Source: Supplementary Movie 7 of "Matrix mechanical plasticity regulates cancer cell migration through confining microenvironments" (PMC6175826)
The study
The authors embed human breast cancer cells (MDA-MB-231) in 3D hydrogels with different mechanical properties, film them live, and test how the matrix and various inhibitors affect cell shape and movement.

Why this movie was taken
It is the vehicle-alone (DMSO) control for a test of protease inhibitors in 4 mg/mL collagen-1 gel, a gel without covalent cross-links; companion movies show cells with GM6001 or marimastat. Medium contains serum and EGF (50 ng/mL). Cells express RFP-LifeAct, which labels F-actin (red). Single panel: 3D rendering of a confocal stack spanning 40 µm, with a grid. White lines are the software's cell centroid tracks, already drawn in the first frame; white squares probably mark current centroid positions (not stated). The last frame shows tracks without red signal; the reason is not stated. One frame every 20 min; the printed clock runs from 0:00:00 to 18:40:00. Scale bar 100 µm.

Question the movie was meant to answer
How much, if at all, do individual cells move within this collagen gel when no protease inhibitor is present?

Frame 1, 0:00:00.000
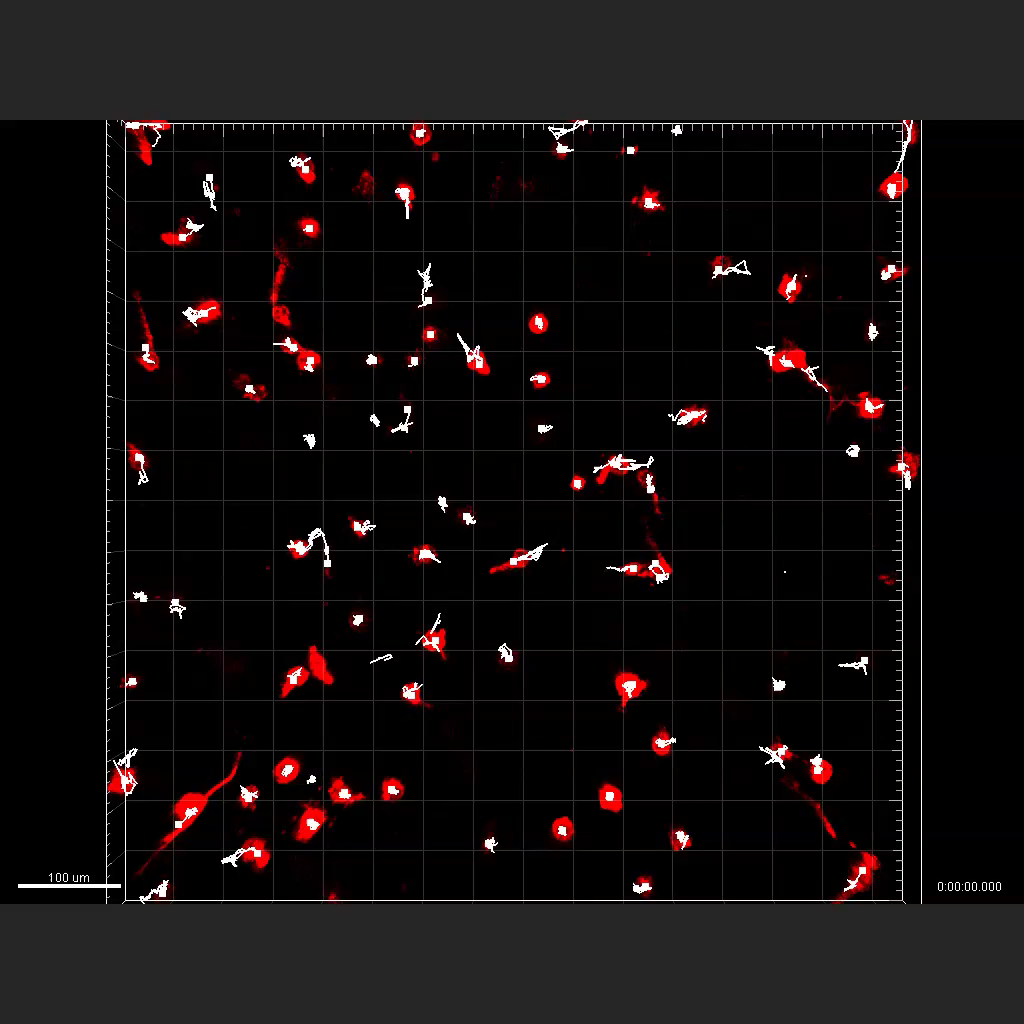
These MDA-MB-231 breast cancer cells sit inside a mesh of collagen-1 fibrils held together without covalent cross-links. In other work, such cells extend actin-rich protrusions, grip fibrils through integrins and pull with actomyosin. They get through tight spaces by cutting collagen with membrane-bound MMPs, by squeezing through pores, or by pushing weakly bonded fibrils permanently aside. Serum and EGF favour protrusion and motility. DMSO should leave the proteases active, so this control sets how far cells move when both cutting and deforming the matrix are available. On its own it cannot separate the two.

At the start the population is already mixed. LifeAct shows many compact, rounded cells, some with F-actin in a ring that fits a cortical shell, among elongated cells that have polarised along an axis. One spindle-shaped cell sends thin processes from both ends, spanning more than 100 µm in total, so the gel already admits long protrusions.

The pre-drawn tracks preview later movement: most are tangles within a cell diameter or two, while a few run roughly 40–60 µm, some doubling back. That suggests local probing with limited net travel in most cells, but the coming frames must show which cell bodies actually relocate.

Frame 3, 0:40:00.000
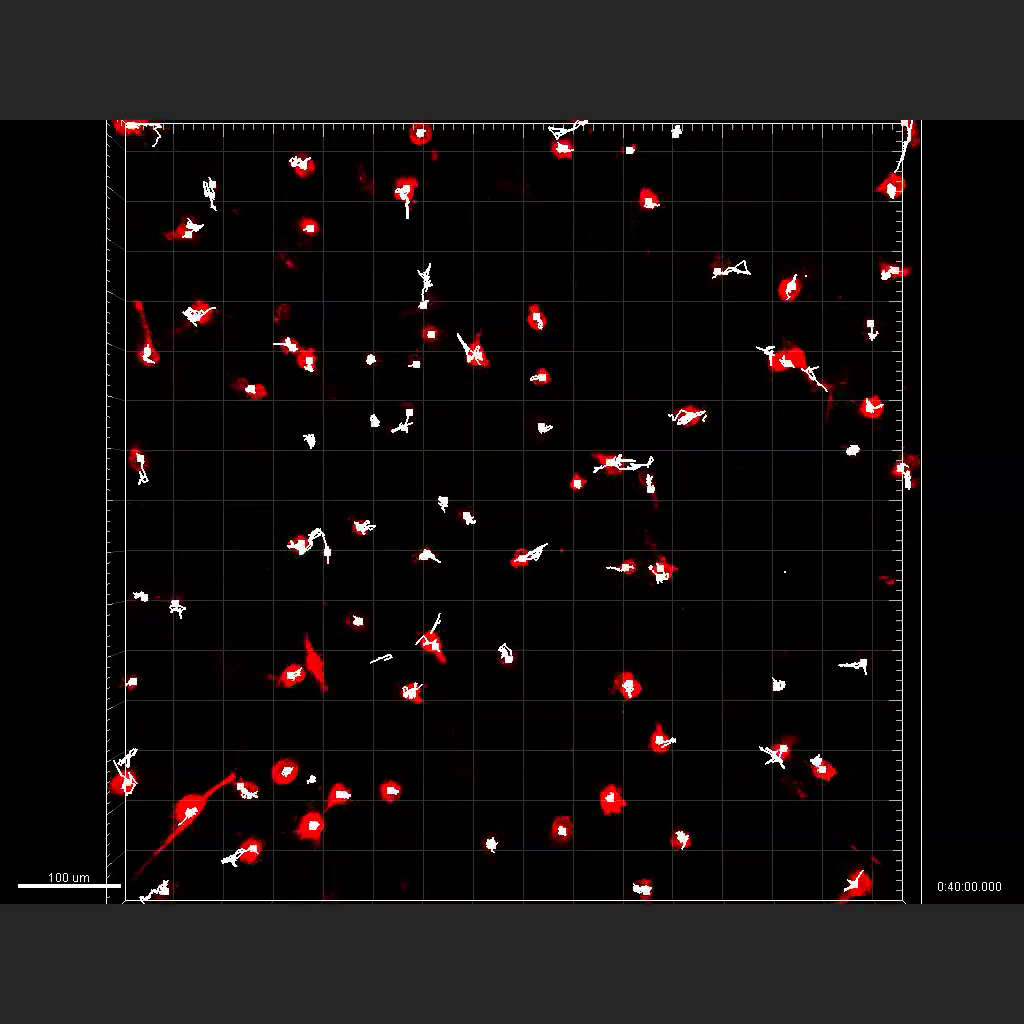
Protrusions are remodelling much faster than cell bodies travel: over 40 minutes many arms shorten, straighten or disappear, while most cell bodies shift by only a fraction of a cell diameter. The long spindle cell keeps its body in place, but its bent upper process loses its hooked tip and straightens, which fits a process pulled taut by actomyosin between the body and an anchored tip. A mid-field elongated cell withdraws its trailing-looking arm and becomes compact, with only a small centroid shift.

Extension continues too. A spindle cell sharpens thin processes at both ends, and a rounded cell puts out a short actin-rich point. So the rounded shape need not be a fixed state.

Several long, faint processes break up and largely vanish, mostly within the first 20 minutes. One untracked upper-left cell, about 90 µm long with its process, loses nearly all its LifeAct: process and body separate into two pieces by 0:20 and are only faint by 0:40. Process retraction alone does not explain a fading body, so this cell either leaves the 40 µm stack or breaks down. So far the rest is probing with little net travel, which cannot yet tell failed traction from slow path-making.

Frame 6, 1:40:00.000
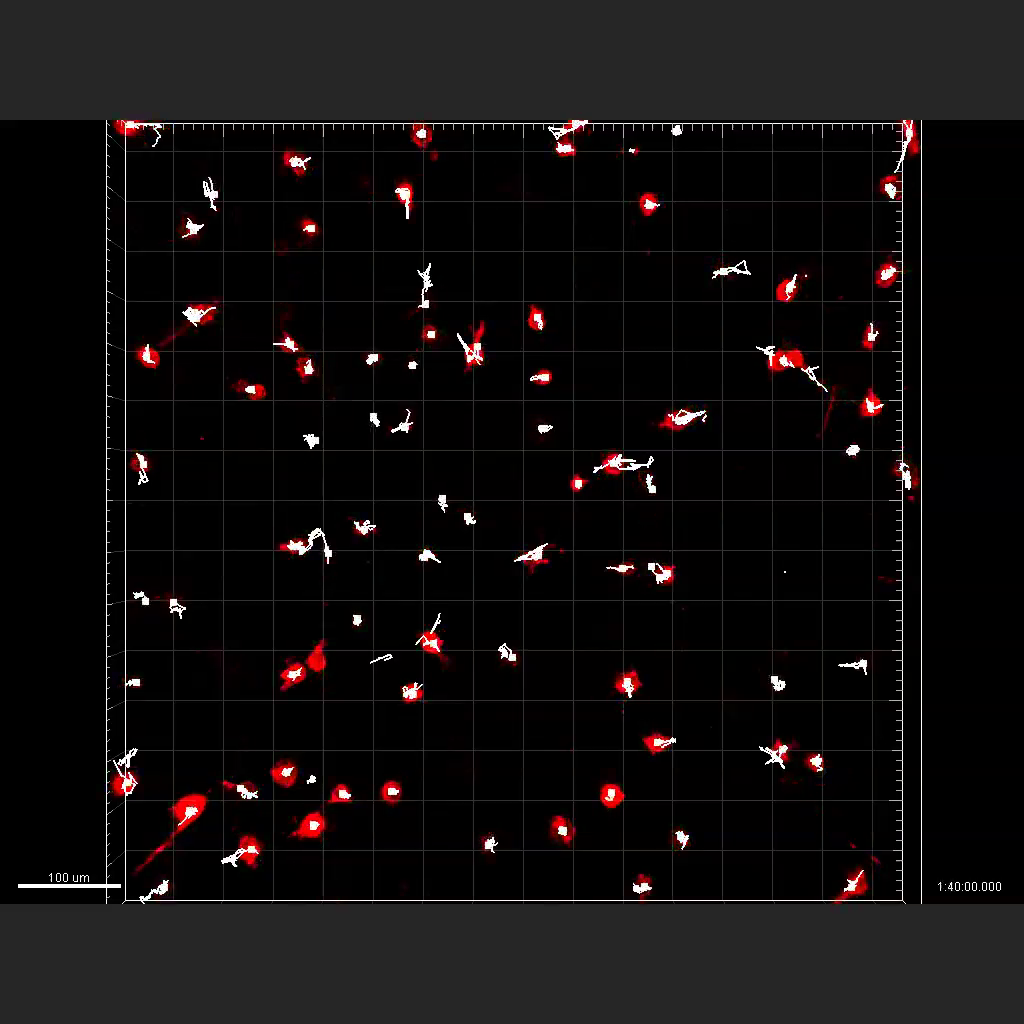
The cells are now giving up long protrusions faster than they gain ground, so losing an arm is not pulling the body forward. The long spindle cell's upper process bends at 1:00, breaks into a short stump and a detached distal piece by 1:20, and is gone from the body by 1:40, while its lower process persists and its body stays put. The process I read as taut probably lost its grip, or its actin thinned below detection. The faint piece left behind lies against a small neighbour and may be that cell's own process. LifeAct signal also weakens across much of the field, so some faint arms may fade rather than retract.

The smaller spindle cell, which has no track, rounds into a teardrop almost in place, and a cell near the edge withdraws its arm within 40 minutes. Other cells keep probing: one sends a new thin process toward that edge cell, and another swaps an upward point for a sideways one, so polarity can turn without travel. One mid-field cell's centroid does shift, by roughly 15–20 µm, as it grows several short arms. Active proteases therefore do not guarantee quick translocation; weak anchorage or yielding fibrils could explain this, but collagen is not visible.

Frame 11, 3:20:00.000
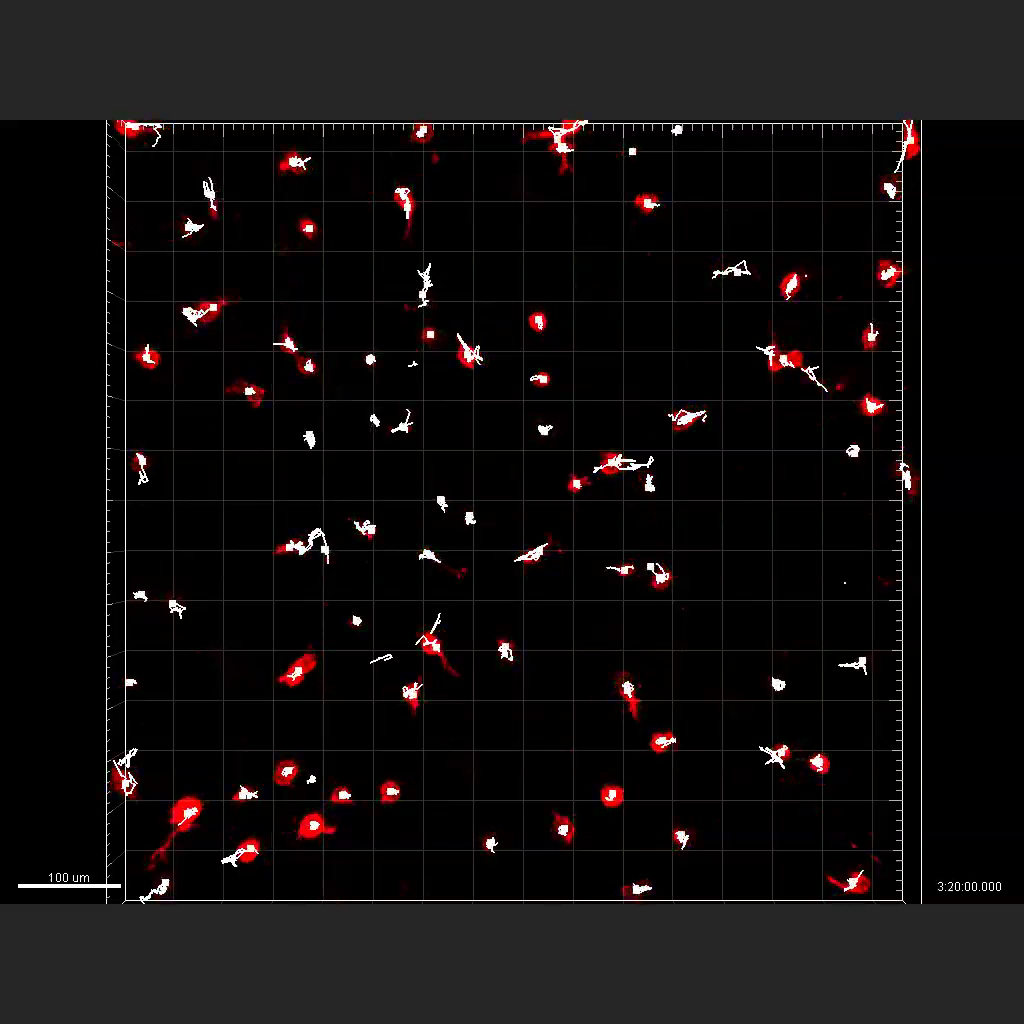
Protrusion and retraction now sometimes coincide with a shift of the body, though the shift is smaller than the tracking suggests. A cell in the upper left, whose arm had nearly reached the edge cell, withdraws it by 2:20 and bulges the opposite way toward a short leading tip. Its centroid marker moves roughly 20 µm, but its LifeAct signal as a whole moves only about 10 µm. This fits a rear released from its anchorage while the front holds, or actin simply moving to the other end; whether the cell stays there will tell.

Elsewhere, reaching still outpaces travel. One compact cell sends out an arm of about 40 µm between 2:20 and 3:00, which then shortens and thickens while the body moves only a few micrometres. A mid-field cell keeps a similar arm without following it. The long spindle cell's remaining process turns crooked, frays and shortens as its body rounds, probably losing tension.

The untracked teardrop cell closes on its neighbour until their LifeAct signals merge. That could be contact or overlap in depth; fusion is not shown.

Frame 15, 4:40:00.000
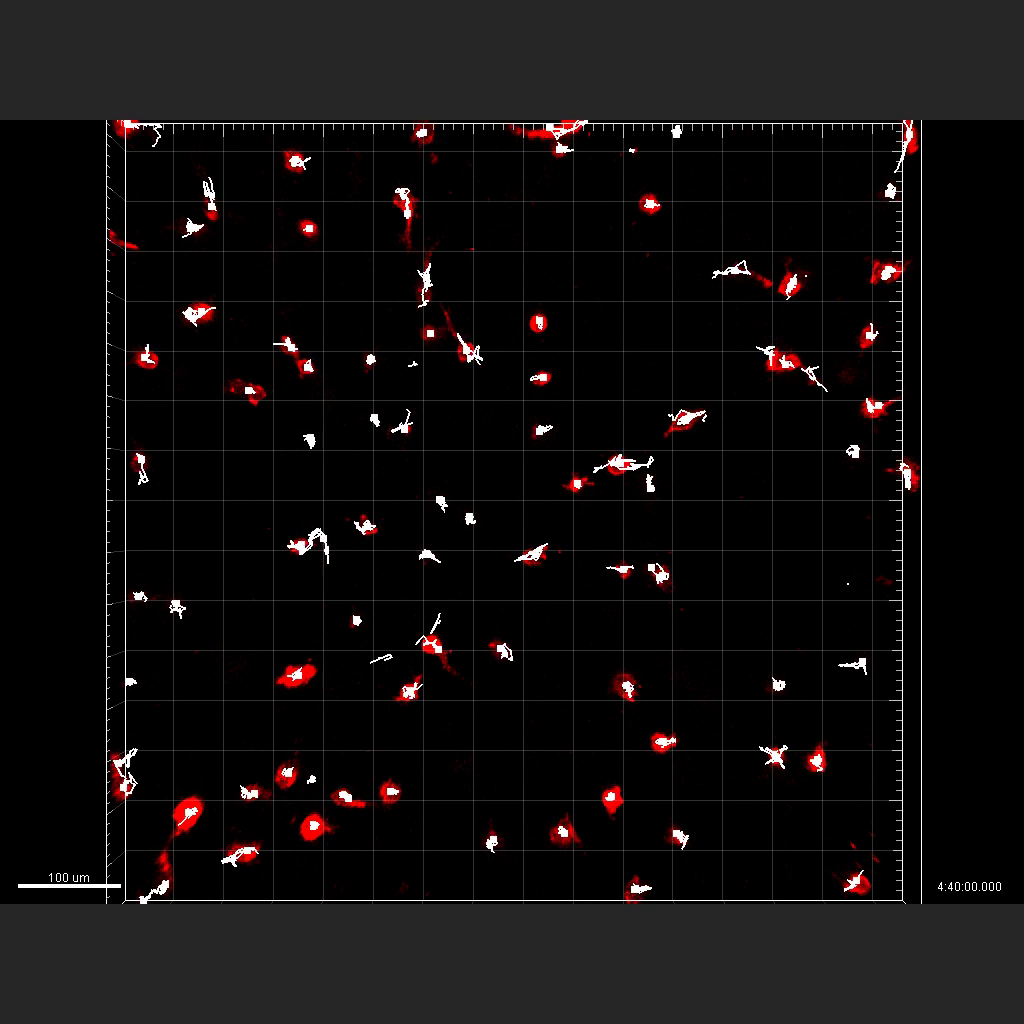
The cells keep redirecting their protrusions while most bodies stay where they are, so a change of polarity still costs little and yields little travel. The upper-left cell that had bulged toward its leading tip is back near its 1:40 position, so that apparent advance was a reversible stretch rather than a step. The elongated cell left of mid-field swings its long axis toward horizontal with hardly any centroid shift, probably by letting go of some fibrils and gripping others. A cell in the lower right-centre shortens its downward arm over about an hour and spreads in place.

New arms replace lost ones: a lower-left compact cell builds a thick side arm, and an upper-centre cell grows a process of about 40 µm from about 4:00. Neither body has followed. One faint cell's centroid moves about 10 µm toward its process, then returns as the process disappears, so some track excursions probably record actin redistribution rather than migration.

The long spindle cell changes the direction of its lower process. It forks at 3:40, the old branch disappears, and the other runs toward a small dim cell at the bottom edge, meeting that cell's signal from 4:00 and thickening near it. A new grip, or a process sent up by the dim cell, could explain this.

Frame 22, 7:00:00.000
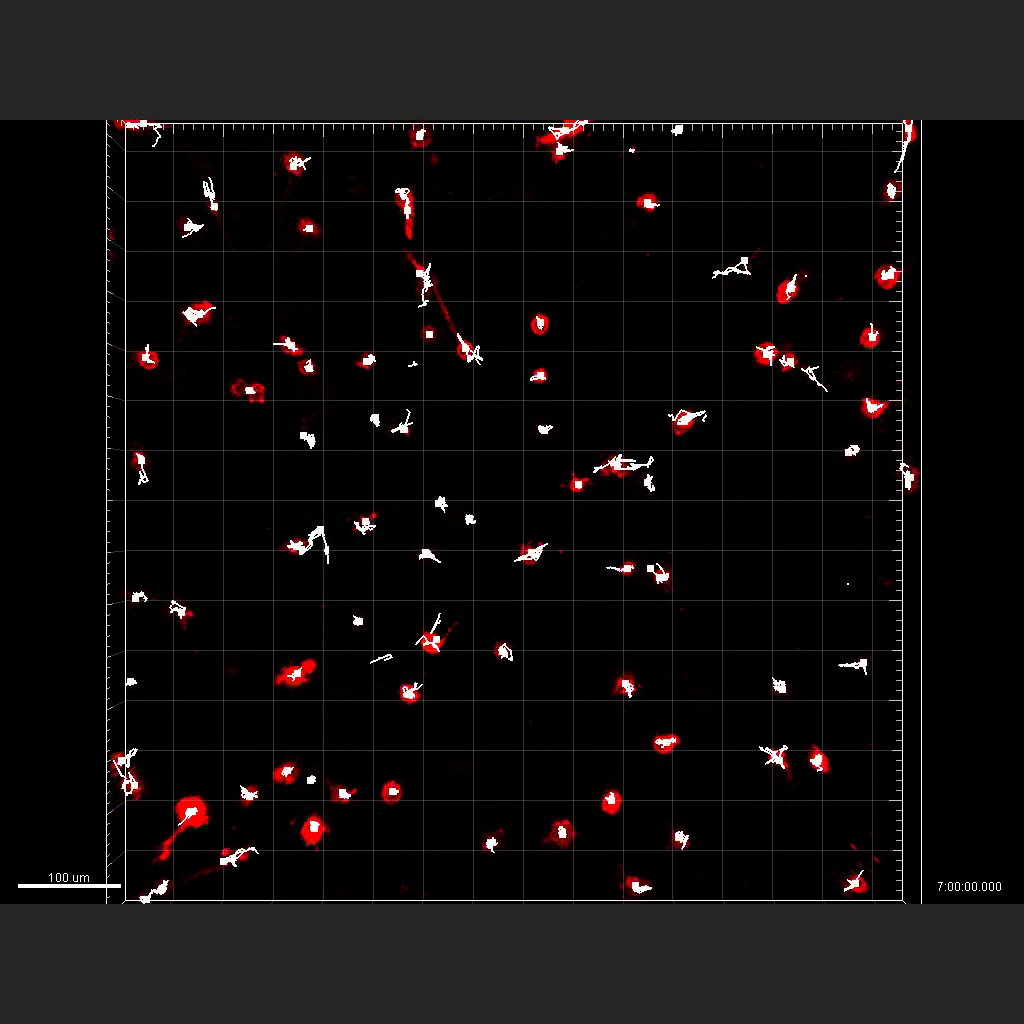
The cells can now build very long processes, yet their bodies remain nearly stationary, so reach does not seem to be the limiting step. The upper-centre process I put at about 40 µm becomes part of a thin actin line of roughly 100 µm, passing one cell and nearly meeting the downward arm of another. It probably combines processes from more than one cell, since a dim cell midway sends its own process upward. Following a shared collagen bundle, aligned by the cells' own pulling, is plausible: in other work, pairs of these cells within about 80 µm bundled the collagen between them, even with MMPs inhibited [PMC5635002]. No fibrils are visible here.

Failed probes are cleared quickly. The lower-left side arm lengthens by 5:00 and is largely withdrawn by 5:20. A mid-field cell extends its downward process until about 6:20, then shortens it while a process grows the opposite way; by 7:00 it has reversed without relocating.

One lower-left cell's centroid shifts about 25 µm toward long thin processes, but its body signal fades, so actin redistribution may contribute. The long spindle cell draws its process off the dim edge cell by about 6:20 and shortens it while its body rounds further.

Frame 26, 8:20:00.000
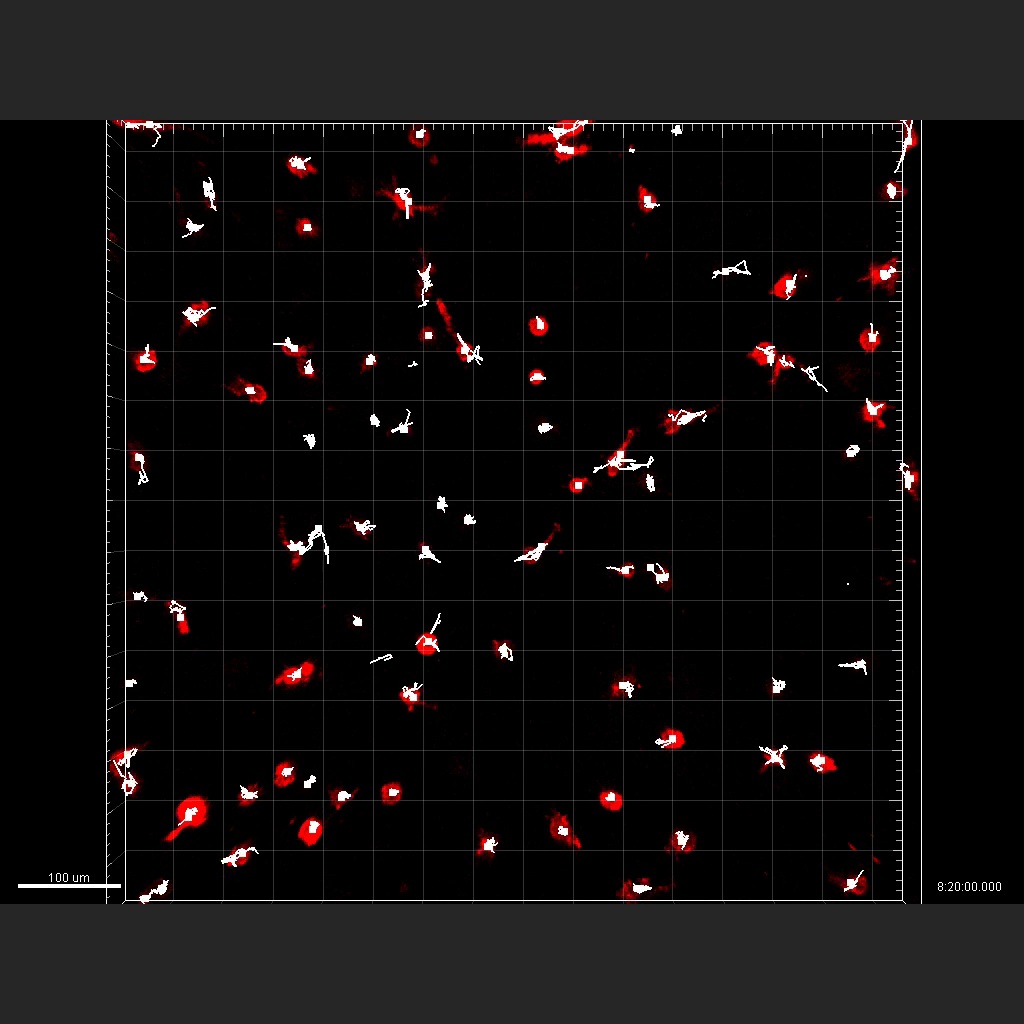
The cells are again trading old protrusions for new ones, and the largest reach in the field ends in retraction rather than travel. The roughly 100 µm upper-centre process shortens to about half that length and thickens as its far end pulls back toward the lower cell, whose body barely moves. Much of that line therefore probably belonged to the lower cell, which seems to have lost its distal grip. The cell above also withdraws its facing arm and puts out sideways processes by 8:20, so the near-meeting did not lead to lasting contact.

The central cell that had just reversed its process withdraws it by 7:40 and is smoothly round at 8:00–8:20. That could be an ordinary loss of polarity or rounding before division; no nuclear marker tells them apart.

Right of mid-field, one cell sends out a new oblique process from about 7:40, while another lengthens its own; their centroids shift only about 10 µm, partly because the actin itself moves. The lower-left cell's earlier 25 µm shift largely reverses once its thin processes disappear, strengthening the redistribution reading. The long spindle cell shortens its remaining process without moving its body.

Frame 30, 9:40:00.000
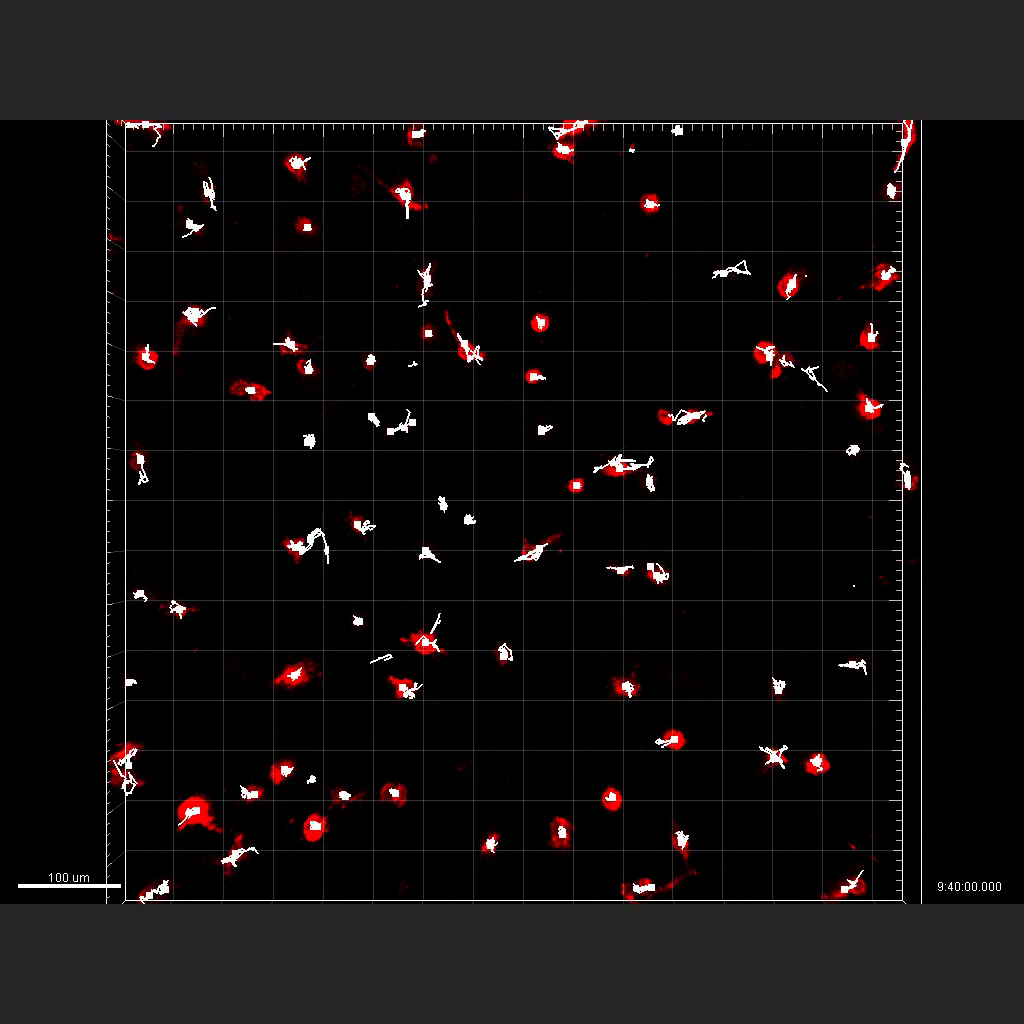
The cells repolarise in place: they dismantle one protrusion and build another elsewhere, while most bodies stay within about 10 µm. The long spindle cell in the lower left shows this best. Its last old process is only a stub by 9:00 and a nub by 9:20, while a new ragged front is already pushing out on another side, growing into an arm toward a neighbour by 9:40. The old and new fronts therefore overlap briefly, and the body barely moves.

The oblique process right of mid-field is gone by 9:00, leaving a compact cell, and a top-edge cell withdraws its arm just as early. Meanwhile, an upper-left cell and one at the bottom edge extend new processes of roughly 40–50 µm, with little body movement. The rounded central cell becomes broad and ragged from 9:00. Right of centre, an elongated cell's LifeAct draws apart into a round bright mass and a longer one by 9:40, about 30 µm apart, so two cells may lie there.

One lower-central cell swaps its downward arm for an upper-left one as its centroid shifts about 14 µm that way, perhaps a small step, perhaps actin redistribution. Protrusive machinery is clearly active, so limited travel probably reflects poor conversion of protrusion into sustained traction.

